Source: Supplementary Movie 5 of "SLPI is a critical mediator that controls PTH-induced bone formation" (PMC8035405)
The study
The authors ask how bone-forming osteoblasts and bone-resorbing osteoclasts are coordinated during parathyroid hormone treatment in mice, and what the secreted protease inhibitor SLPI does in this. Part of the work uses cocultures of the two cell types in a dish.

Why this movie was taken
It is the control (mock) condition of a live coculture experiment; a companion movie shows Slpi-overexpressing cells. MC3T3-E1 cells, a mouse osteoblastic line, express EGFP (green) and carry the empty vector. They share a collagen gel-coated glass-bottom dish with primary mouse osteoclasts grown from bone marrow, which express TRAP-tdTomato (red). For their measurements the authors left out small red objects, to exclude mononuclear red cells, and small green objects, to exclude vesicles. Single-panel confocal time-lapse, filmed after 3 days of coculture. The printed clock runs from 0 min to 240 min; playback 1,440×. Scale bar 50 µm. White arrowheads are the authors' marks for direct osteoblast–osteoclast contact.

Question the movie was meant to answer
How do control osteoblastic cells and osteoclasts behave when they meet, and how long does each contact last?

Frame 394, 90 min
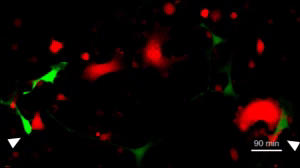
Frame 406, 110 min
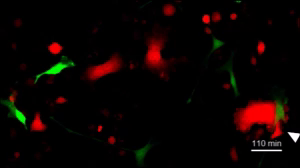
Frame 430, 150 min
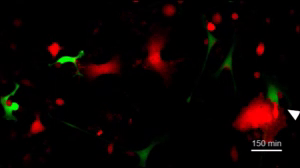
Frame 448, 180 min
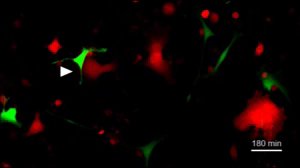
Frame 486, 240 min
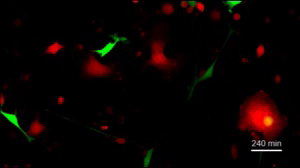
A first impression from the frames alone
A released osteoblastic cell returns along its tail and ends as a round EGFP-positive body inside the osteoclast's outline. Frames show the partner outside the osteoclast as a spindle at 220 min, with a thin tail still leading onto the osteoclast. By 240 min the spindle is gone and a compact, round EGFP-positive body lies wholly within the TRAP-positive outline, on or near the tail's line. Small TRAP-positive cells that had flanked the spindle appear to stay outside. Inference: loss of front adhesion followed by recoil of a taut tail could pull the cell back over or under the osteoclast. Uptake of a living or dying cell, or the start of heterotypic fusion, would look the same in one plane. Osteoclasts are known to be able to take up dying cells and debris, so the outcome matters: this would be a contact that ends in capture, not separation.

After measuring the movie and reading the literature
Bone-forming cell snaps back onto an osteoclast
One osteoblast-line cell that had crawled off an osteoclast lost its two front arms and, within 20 minutes, moved back towards its own thin tail and appeared as a round body overlying the osteoclast in the image; the film stops there, so whether it lay above, below or inside cannot be told.

What cannot be settled comes first: there is no z-stack, no marker for death or division, and the movie ends at the first time point of the final state. Capture by the osteoclast is therefore untested, and everything below concerns one cell.

Seen. An osteoblastic cell that had spent over two hours against an osteoclast crawls away. By 220 min it is a straight spindle between two front arms, while a faint EGFP tail crosses the osteoclast and earlier could be followed to the bottom of the frame. At 230 min, an image the first reader did not have, both arms are gone and the cell is a bright triangle at the osteoclast's edge. At 240 min it is a round body about 16 µm across with red on all sides. It moved 25 and then 45 µm in successive 10-min steps; the field's median is about 5 µm. Among 491 area-stable links in four fields of both coculture movies, one other exceeds 20 px, probably a clump splitting. The osteoclast hardly moved, and drift, splicing and focus change do not explain it.

Inferred. Loss of front adhesion followed by recoil is the best reading. Tension was not measured, and the body lies about 10 µm beside the tail's line, which speaks against simple sliding along it. The tail brightens below the osteoclast at 240 min, so the pull may lead past the osteoclast. Known parallels are slingshot translocation after adhesion failure (PMC6414652) and rounding within 15 min of partial detachment (PMC10165398).

Undecided. Red in the footprint is unchanged on arrival (239.7 to 238.2), against an obvious void, but about half those pixels are saturated and the same cell's earlier crossing gives only a weak, mixed positive control. EGFP in the cell halves in the last interval while other cells lose 7-10%; this fits a body partly out of focus, quenching, or death. EGFP outside the body is near zero, against completed fusion. Mitotic rounding stays open.

It does not repeat: 1 of 98 time points in four fields has a compact EGFP body enclosed by red.

The paper reports contact duration only. Fig. 3c appears to show this field with the osteoclast cropped out, and Figs S7 and S8d plot durations. I commit to recoil with rounding above or below the osteoclast (60%), capture 17%, mitosis 11%, death without uptake 8%. A z-stack or three more frames would decide.

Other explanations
1. Capture or engulfment, alive or dying (about 17%): for, round body wholly on red, EGFP halved. Against, no cup or osteoclast movement, outside-to-overlap in one 10-min interval, no red void seen (weak, saturated). Not excluded.
2. Mitotic rounding with displacement along unequal attachments (about 11%): for, arms withdrawn, sphere, thin fibre. Against, 70 µm in 20 min and EGFP falling rather than rising. Untested: no nuclear marker, movie ends.
3. Death or detachment without engulfment (about 8%): for, EGFP loss; no fragments seen.
4. Onset of heterotypic fusion (about 2%): EGFP falls to 0-6 grey levels outside the body, so no visible mixing at 240 min.
5. A different cell from another focal plane (about 1-2%): the 230-min image gives a continuous track and the old site is empty.
6. Splice, drift or codec artefact (<1%): regular cadence, small drift, steady sharpness.

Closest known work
Nearest: PMC6414652 (opened), slingshot migration: NIH3T3 and other mesenchymal cells stretch fibres, adhesion failure gives sudden recoil and rapid cell translocation. Same: abrupt displacement after adhesion loss. Differs: trailing-edge failure and forward motion in fibre matrix; here front arms lost and backward motion. Left as new: only that a cell released from an osteoclast does this and ends overlapping the same osteoclast, in one event.
PMC10165398 (opened): interphase HeLa cells round within about 15 min of partial de-adhesion, leaving retraction fibres, much like mitosis. Same: timing, rounding, fibre. Differs: enzyme-induced, no osteoclast.
PMC7181839 (opened): zebrafish osteoclasts engulf osteoblast-derived vesicles live. Differs: vesicles, not a whole cell.
PMC12266958 (opened): time-lapse human osteoclast-osteoblast coculture; associations counted, no capture in the passages read.
PMC5775424 (opened): intravital contact number and duration; no engulfment passage returned.
PMC11955613, PMC10743571 (opened): apoptotic bone cells and phagocytes; no whole-osteoblast uptake by osteoclasts in passages read.
PMC4910015 (abstract only): edge retraction and fibres in mitotic rounding.

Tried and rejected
Different cell: rejected by the 230-min image. Global dimming, focus, drift: rejected. Osteoclast spreading over the cell: centroid and area nearly constant. Completed fusion: no EGFP outside the body. Red-void test for a vacuole: no void, but 45-66% saturated and its in-movie positive control is weak and mixed, so inconclusive. Sliding exactly on the tail: about 10 µm offset, not supported. Raw speed comparison with Movie 6: confounded by merging blobs; repeated with area-stable links.

